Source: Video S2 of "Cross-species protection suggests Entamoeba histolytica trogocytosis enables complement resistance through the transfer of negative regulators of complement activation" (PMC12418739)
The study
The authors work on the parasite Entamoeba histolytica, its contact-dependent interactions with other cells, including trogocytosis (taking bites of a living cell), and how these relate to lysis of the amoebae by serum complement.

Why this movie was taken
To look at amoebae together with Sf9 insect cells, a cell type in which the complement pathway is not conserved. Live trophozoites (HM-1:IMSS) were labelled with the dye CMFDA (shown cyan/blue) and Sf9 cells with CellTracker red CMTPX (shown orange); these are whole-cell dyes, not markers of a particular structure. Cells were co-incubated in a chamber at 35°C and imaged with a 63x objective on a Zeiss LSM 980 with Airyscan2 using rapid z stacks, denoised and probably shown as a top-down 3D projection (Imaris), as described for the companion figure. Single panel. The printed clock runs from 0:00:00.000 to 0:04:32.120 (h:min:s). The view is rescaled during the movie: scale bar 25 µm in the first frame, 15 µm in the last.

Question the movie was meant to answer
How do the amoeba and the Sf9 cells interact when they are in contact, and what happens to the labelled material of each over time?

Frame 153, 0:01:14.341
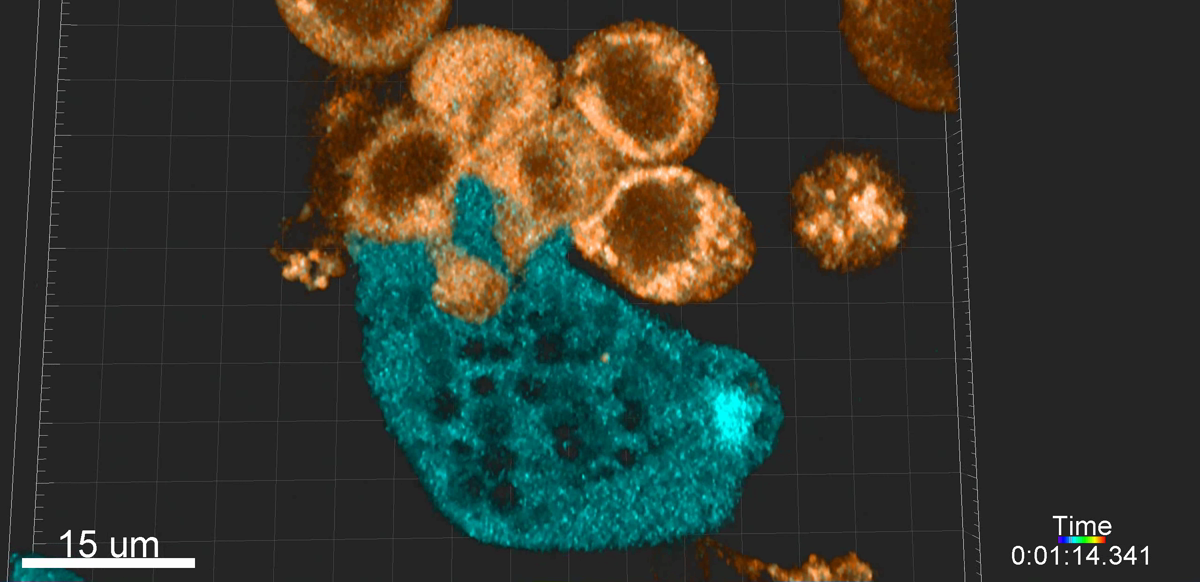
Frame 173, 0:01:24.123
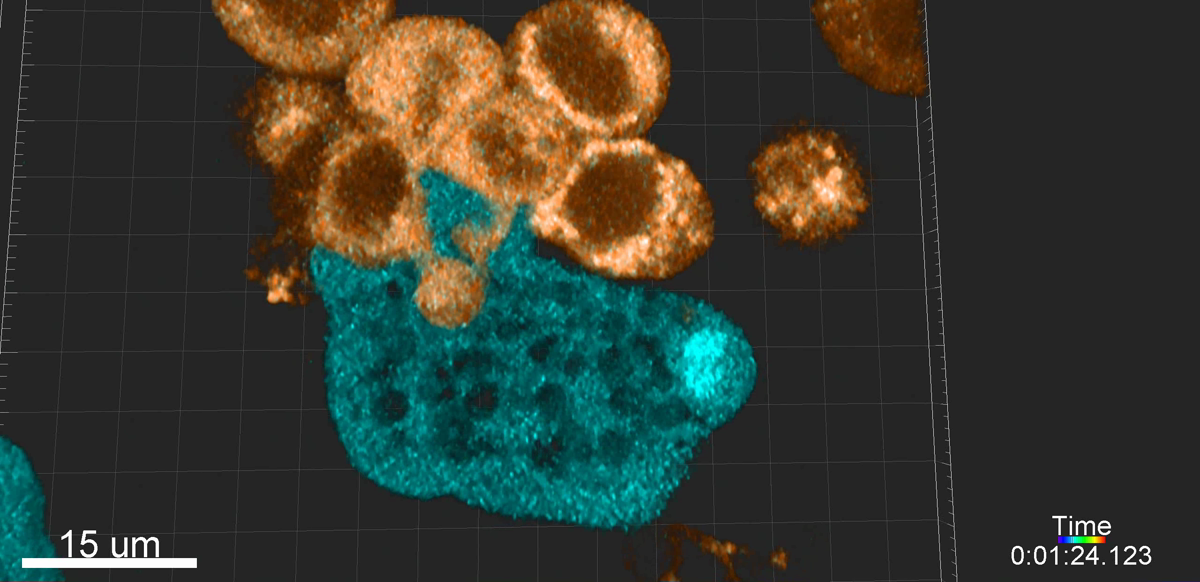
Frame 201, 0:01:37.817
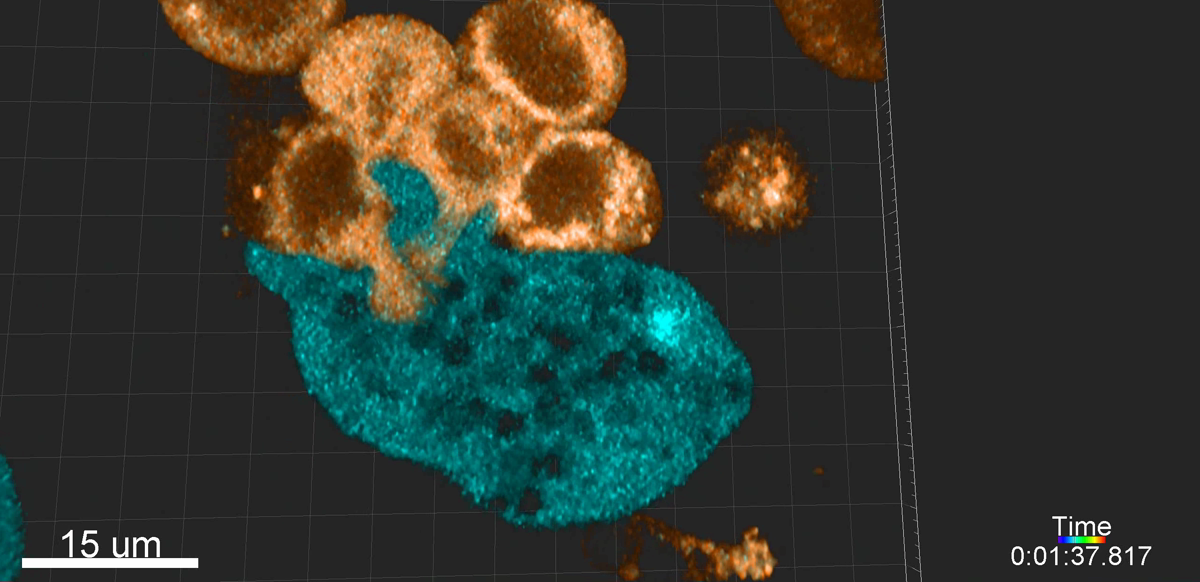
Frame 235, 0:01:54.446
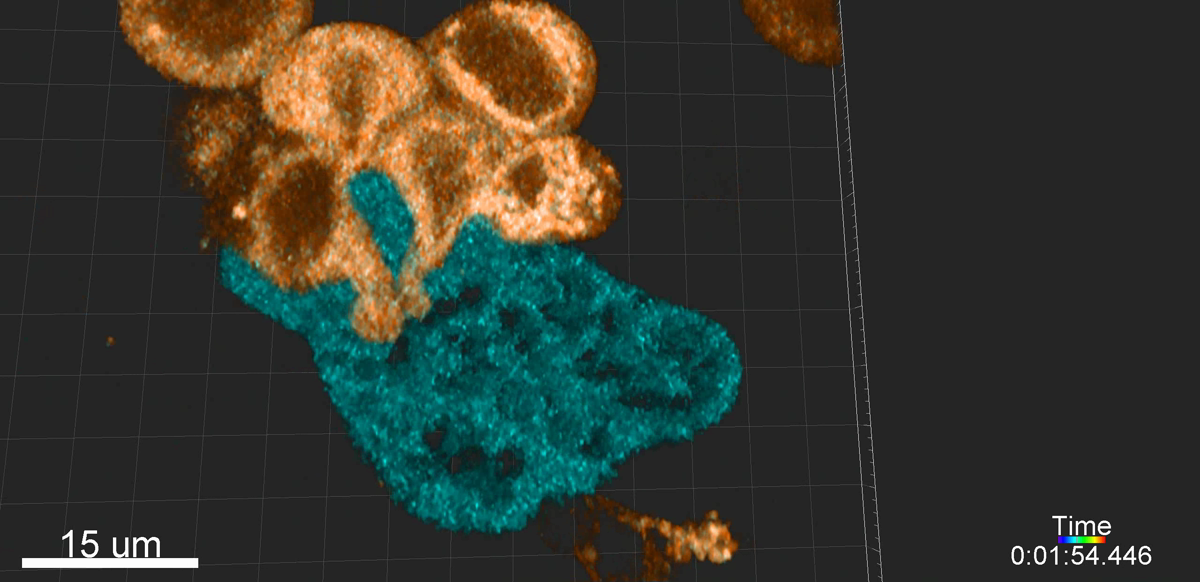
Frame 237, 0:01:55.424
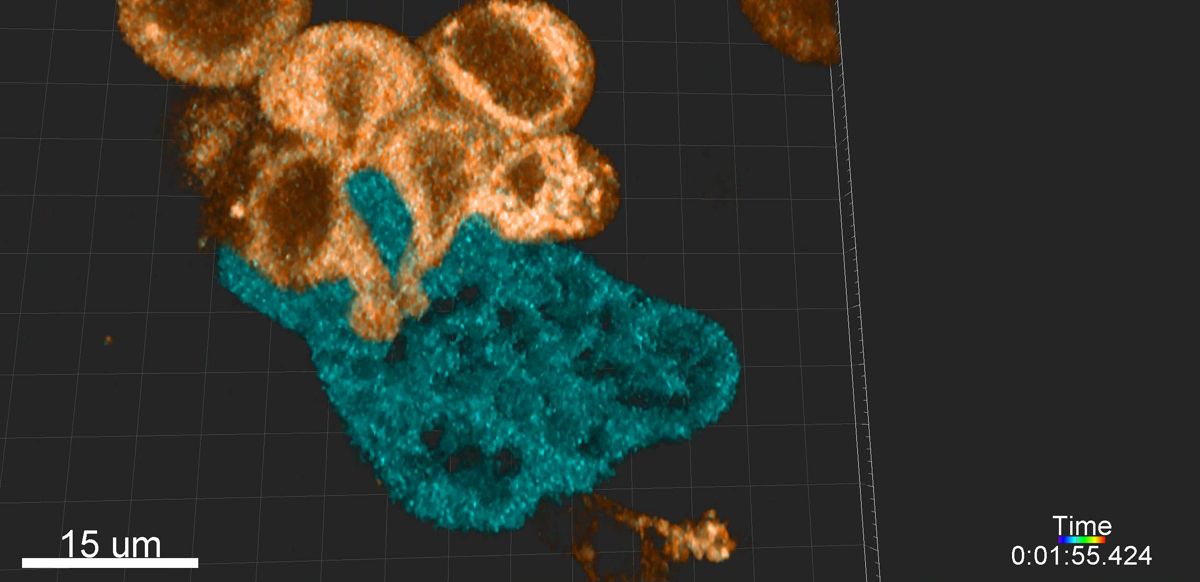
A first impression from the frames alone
A nearly closed bite reopens and is lost: trogocytic constriction looks reversible. Seen: the CMTPX-labelled tongue rounds into a knob of nearly 6 µm on a neck of about 1-2 µm by about 1:18. The neck then widens to about 3 µm by 1:51, and the knob disappears by about 2:08 with no matching CMTPX body in the amoeba. Known: trogocytosis is usually described as actin-driven pinching that ends in scission. Inference: the amoeba may abort bites when its cup cannot beat Sf9 cortical tension, so bite attempts and bites taken would be different quantities. Depth drift is the main competing explanation.

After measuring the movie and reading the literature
An amoeba's near-finished bite seems to reopen
In one event, an amoeba pinched a piece of an insect cell almost to the point of cutting it off, the pinch then appeared to widen and the piece vanished from view, and a piece of similar size was cut off at the same place about a minute and a half later, but the movie cannot tell real reopening from a shift in imaging depth.

The test that would decide this, following the neck and the knob's volume through the raw z stacks, cannot be run on rendered movies. The depth tests that could be run mostly went against a true reopening.

What is seen: an amoeba draws a tongue of an Sf9 cell into itself. The tongue becomes a knob 5.4-5.9 µm across on a neck that narrows to under 1 µm at about 1:17-1:21, then widens to about 2 µm by 1:35 and about 3 µm by 1:52. The knob keeps its width until 1:56, drops below 4 µm within a few seconds, and cannot be recognised by 2:08. No knob-sized separate body is visible; the same detector finds one later. A knob is again present at the same site and is cut off at about 3:41. So the bite was not simply lost. That it is the same tongue is inference.

The count is small. Of three constrictions I could measure in two independent recordings, one seems to reopen and two run to a cut.

Depth speaks against a plain reading. A second strand, from the neighbouring Sf9 cell, fades from 3 µm wide to nothing and is back about 15-20 seconds later. A detached piece, which cannot reopen, appears as 6.9, 2.9 and then 4.1 µm wide. While the neck widens, a free Sf9 cell's profile shrinks from 9.9 to 3.9 µm and vanishes, and the knob dims and recovers. The left-hand Sf9 cells shift 3-4 µm just as the knob is lost. Apparent gaps at strict thresholds also come and go in a neck that was still joined.

For a real relaxation: the widening holds at three thresholds, the knob's width stays steady meanwhile, and the early widening comes with almost no dimming. I put real relaxation at about 30% and depth and orientation at nearly 60%.

The proposed cause, Sf9 cortical tension beating the amoeba's cup, is untested: there is no actin label, tension measure or comparison.

The paper says only that amoebae nibble Sf9 cells, at least two at once in this video; neither Fig 5 nor Fig S4 shows this event. The nearest known result is Dictyostelium, where attempts stall at a yeast neck, the particle is released, and a later attempt severs it; macrophages do similar things to soft beads. Only the species and the live target would be new.

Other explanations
Real relaxation, then a second successful attempt (about 32%). For: neck widening at three thresholds with steady knob width; no separate body; Dictyostelium precedent. Against: 1 of 3 constrictions only; the depth controls above; loss coincides with a cell jolt.
Cut at about 1:20 and the body later left the slab (about 8%). For: gap at frame 164 at thresholds 70 and 90; absence within the slab is not proof. Against: strict-threshold gaps also appear in a neck that is not yet cut; knob visibly joined at 206-239.
Knob broke up (about 2%). For: ragged outline and beads at 244-256. Against: one bead is about 1% of the knob's volume.
Splice or repeated frames: low; only frames 575-576 are near-duplicates, larger steps every 3-5 frames mark new stacks with slow view panning between.

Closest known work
Nearest, PMC3022777 (opened, passages): Dictyostelium on budded yeast. In the Figure 1 cell, two uptake attempts stall at the neck and the particle is released, and the third severs it; cups can advance, retract and advance again. Same: constriction, failure, later cut. Differs: species, walled target, actin label. Left as new: only that it might happen in E. histolytica on a live animal cell, unproven here.
PMC8585483 (opened, passages): macrophages on soft beads, partial-eating attempts about 14% and popping about 24% of events; target recoils. Differs: beads cannot be severed.
PMC12716991 (opened, passages): target cortical tension decides macrophage trogocytosis versus phagocytosis; nothing on reopened bites in the passages found.
PMC5524646 (opened, passages): E. histolytica tunnels and AGCK1; no reopening in the passages found.
PMC8616307 (opened, passages): review, tunnel formation as key event; no reversal found.
Not opened, seen in searches: PMC6495370, PMC5574710, PMC5838018.

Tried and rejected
First neck measure could route through the right-hand tongue; replaced. Amoeba-body tracking correlated poorly (0.36-0.74 in most steps) and was not used. Volume balance between knob and parent cell was not attempted: segmentation merges the cells and depth moves. Searches on scission and on Naegleria/Dictyostelium nibbling gave nothing closer. Corrected from my first draft: 8 searches, not 9; the clump did not move as one; the strict-threshold gap at frame 164 is not evidence of a cut; the later cut is dated to frame 452; probability of the novel case lowered from 0.38 to 0.30 after a check.

